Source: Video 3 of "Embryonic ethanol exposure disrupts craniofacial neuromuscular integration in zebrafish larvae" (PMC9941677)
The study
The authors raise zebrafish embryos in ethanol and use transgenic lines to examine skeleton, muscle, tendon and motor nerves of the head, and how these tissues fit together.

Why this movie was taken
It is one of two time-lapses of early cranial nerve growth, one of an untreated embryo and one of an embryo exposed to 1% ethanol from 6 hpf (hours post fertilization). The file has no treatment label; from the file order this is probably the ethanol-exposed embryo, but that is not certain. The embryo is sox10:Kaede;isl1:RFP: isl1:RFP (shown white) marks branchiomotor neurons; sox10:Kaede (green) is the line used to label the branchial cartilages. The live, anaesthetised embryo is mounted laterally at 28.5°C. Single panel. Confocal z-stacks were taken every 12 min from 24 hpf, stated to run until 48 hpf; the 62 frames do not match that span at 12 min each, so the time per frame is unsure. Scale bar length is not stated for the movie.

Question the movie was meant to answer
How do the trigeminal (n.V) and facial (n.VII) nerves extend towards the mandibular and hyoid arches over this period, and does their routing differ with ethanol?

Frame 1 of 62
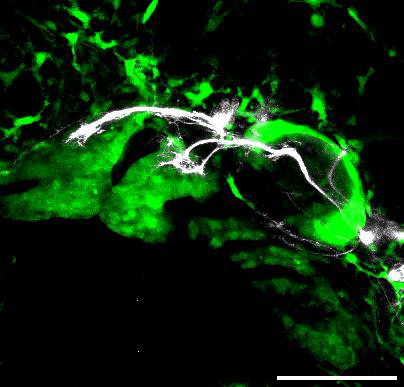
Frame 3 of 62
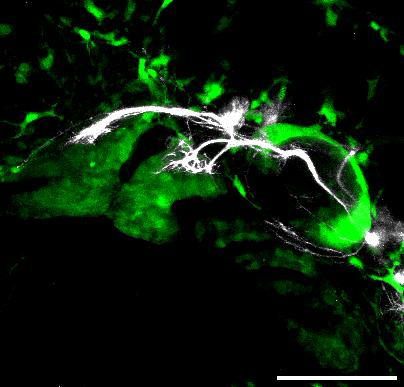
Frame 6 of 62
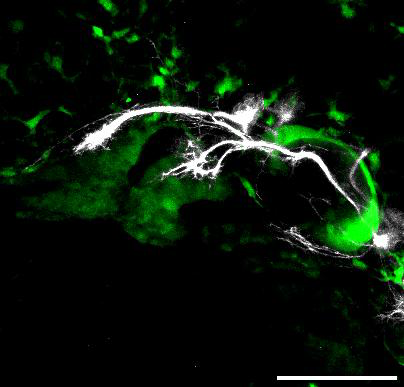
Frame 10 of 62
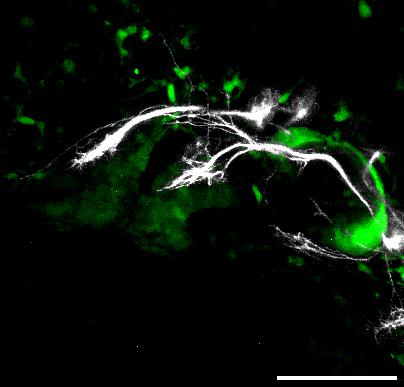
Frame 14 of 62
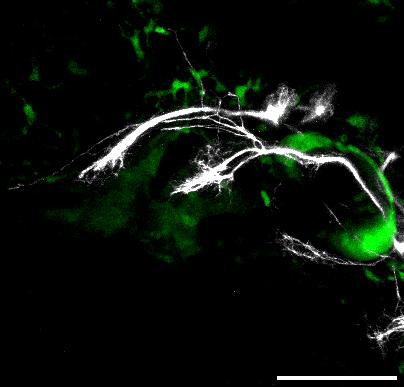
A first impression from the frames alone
Inter-nerve fascicles may form by being drawn out as the two roots separate, not only by growth. Seen: at frames 1-4 strands from the n.V exit region come down almost onto the n.VII trunk. By frames 10-14 the n.V cell cluster lies farther dorsal and posterior relative to the n.VII branch point, and separate fascicles span the widened gap. Inference: axons already shared between the roots could have been stretched and unzipped by tissue separation, so the web may record an early sorting event. Established from work on hindbrain patterning: axons of neurons near a segment boundary can leave by a neighbouring exit point. Posterior trigeminal axons leaving with n.VII and rejoining n.V outside the brain is therefore a possible source. Rotation of the head could exaggerate the apparent separation.

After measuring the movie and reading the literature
Strands between two head nerves: growth, little early stretching
In one strand followed in each of two zebrafish embryos, the link between the jaw nerve and the hyoid nerve advanced at its tip, and in the embryo whose nerve roots appear to move apart the existing strands hardly lengthened at first, although one strand in the other embryo did lengthen later.

Limits first. The movies are projections of one embryo each, the treatment label is inferred, and most of the web exists before main frame 1. How it first formed there cannot be tested. One measurement went against me: in Video 2 a strand attached to both nerves lengthens from 47 to 73 px by frame 40, so stretching of attached strands is not excluded.

The proposal was that strands between the trigeminal (n.V) and facial (n.VII) nerves are drawn out as the roots separate. The separation is there: in the main movie the n.V cell cluster moves from 25 to 54 px from the n.VII branch point by frame 20. The web does not follow. Its span to one tracked crossing is 49 then 54 px; over 81 tracking settings the ratio is 1.03 (0.90-1.34), below the root ratio of about 2.05 in 81 of 81. That is one crossing, retracked, not 81 strands. The method does detect lengthening of the n.V root, 42 to 69 px. After frame 20 the span rises, median 1.15 by frame 28. The strands converge on n.VII; the cluster only covered that point at first.

Tip growth was followed in one strand per embryo. In Video 2, a strand crosses an already open gap in frames 1-6, with the cluster distance going from 57 to 53 px. This is the first reader's own refuter, met in 1 of 1 usable sibling movie. In the main movie, the lowest strand's front passes a fixed strand and advances from 51 to 97 px ahead of the branch point between frames 3 and 13. It first falls back from 64, and a stricter threshold gives an uneven series, so this second case is weaker.

What moves the root is untested: head rotation and real shear both fit. Which neurons make the strands is also untested. The source paper's Fig. 1D draws a sensory line from n.VII joining n.V, and a motor branch from n.V towards muscles beside n.VII; these strands may be their early forms. Fig. 8B and 8F show strands with and without ethanol, without comment, so an ethanol effect is unlikely. The text reports only normal early routing.

Tension-driven unzipping is known in explants and stretch of attached axons in culture. What is left is small: a filmed case of tip growth linking two cranial nerves, with possible later stretch. The early drawing-out is not supported; as a later contributor it remains open.

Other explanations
R1. Drawn out by root separation (first reader). For: root-J doubles; a doubly attached strand in Video 2 lengthens 1.55-fold by f40. Against: main early span ratio 1.03 while roots double; Video 2 crossing occurs with no widening. Main cause of early web: 0.08. Contributor to later lengthening or before frame 1: 0.45, not excluded.

R2. Rotation seen in projection makes the separation. For: cluster shifts relative to J while J to green otic-region tissue stays 42 to 38.6 px. Against: the n.VII tract bend stays with J (dx 60-69), though its depth is unknown. About 0.45 as a large contributor.

R3. Real shear that lengthens the n.V root. For: 42 to 69 px. Against: un-foreshortening gives the same. About 0.4, overlaps R2.

R4. Ordinary anatomy: early branches of known nerves. For: Fig. 1D draws a sensory line leaving n.VII and joining n.V along the jaw, and a motor branch from n.V back towards muscles beside n.VII; an over-eye fibre drawn as sensory in Fig. 1D looks like one labelled in Fig. 8C. Against: 4 dpf schematic, no tracing to 24 hpf. About 0.6.

R5. Posterior trigeminal axons leaving with n.VII. For: strands run from n.VII to n.V. Against: no origin traced; Fig. 1D draws r3 axons joining n.V directly. About 0.2.

R6. Ethanol-specific. Against: Video 2, and Fig. 8B and 8F both show strands. About 0.03.

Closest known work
PMC9941677 (source; opened): nearest. Same embryos; Fig. 8B/F picture the strands and Fig. 1D draws mature n.V/n.VII links. Left as new: only the timing and manner of extension of one strand per embryo.
PMC5478281 (opened): tension controls zippering/unzippering in mouse olfactory explants; says in vivo observation is still needed. I have no unzipping evidence.
PMC4547500 (opened): axons spanning moving tissue lengthen by stretch after growth cones arrive; would fit the later Video 2 strand lengthening, in culture not embryo.
PMC2716342 (opened): Lrrn2 misexpression in chick r2/3 sends some axons to the r4 exit; a manipulation, no rejoining of n.V.
PMC5098159 (opened): Isl1-deficient mice have misrouted trigeminal/facial axons; mutants, fixed tissue.
Ten title/abstract searches gave no film of these links forming; older anatomical papers may lie outside the index.

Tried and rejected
First tip detector in Video 2 was erratic (dx -46 to -130); replaced by fixed-band profiles and a threshold scan. Shortest path to the Video 2 cluster centre (60 to 107 px) includes part of n.V, so I remeasured to the attachment point. Same recording in both movies: no. n.VII bend as a depth marker: inconclusive. My first report gave the web span as growing 3-9%, called Video 2 decisive, and left out the Video 2 strand lengthening; all three are corrected here.

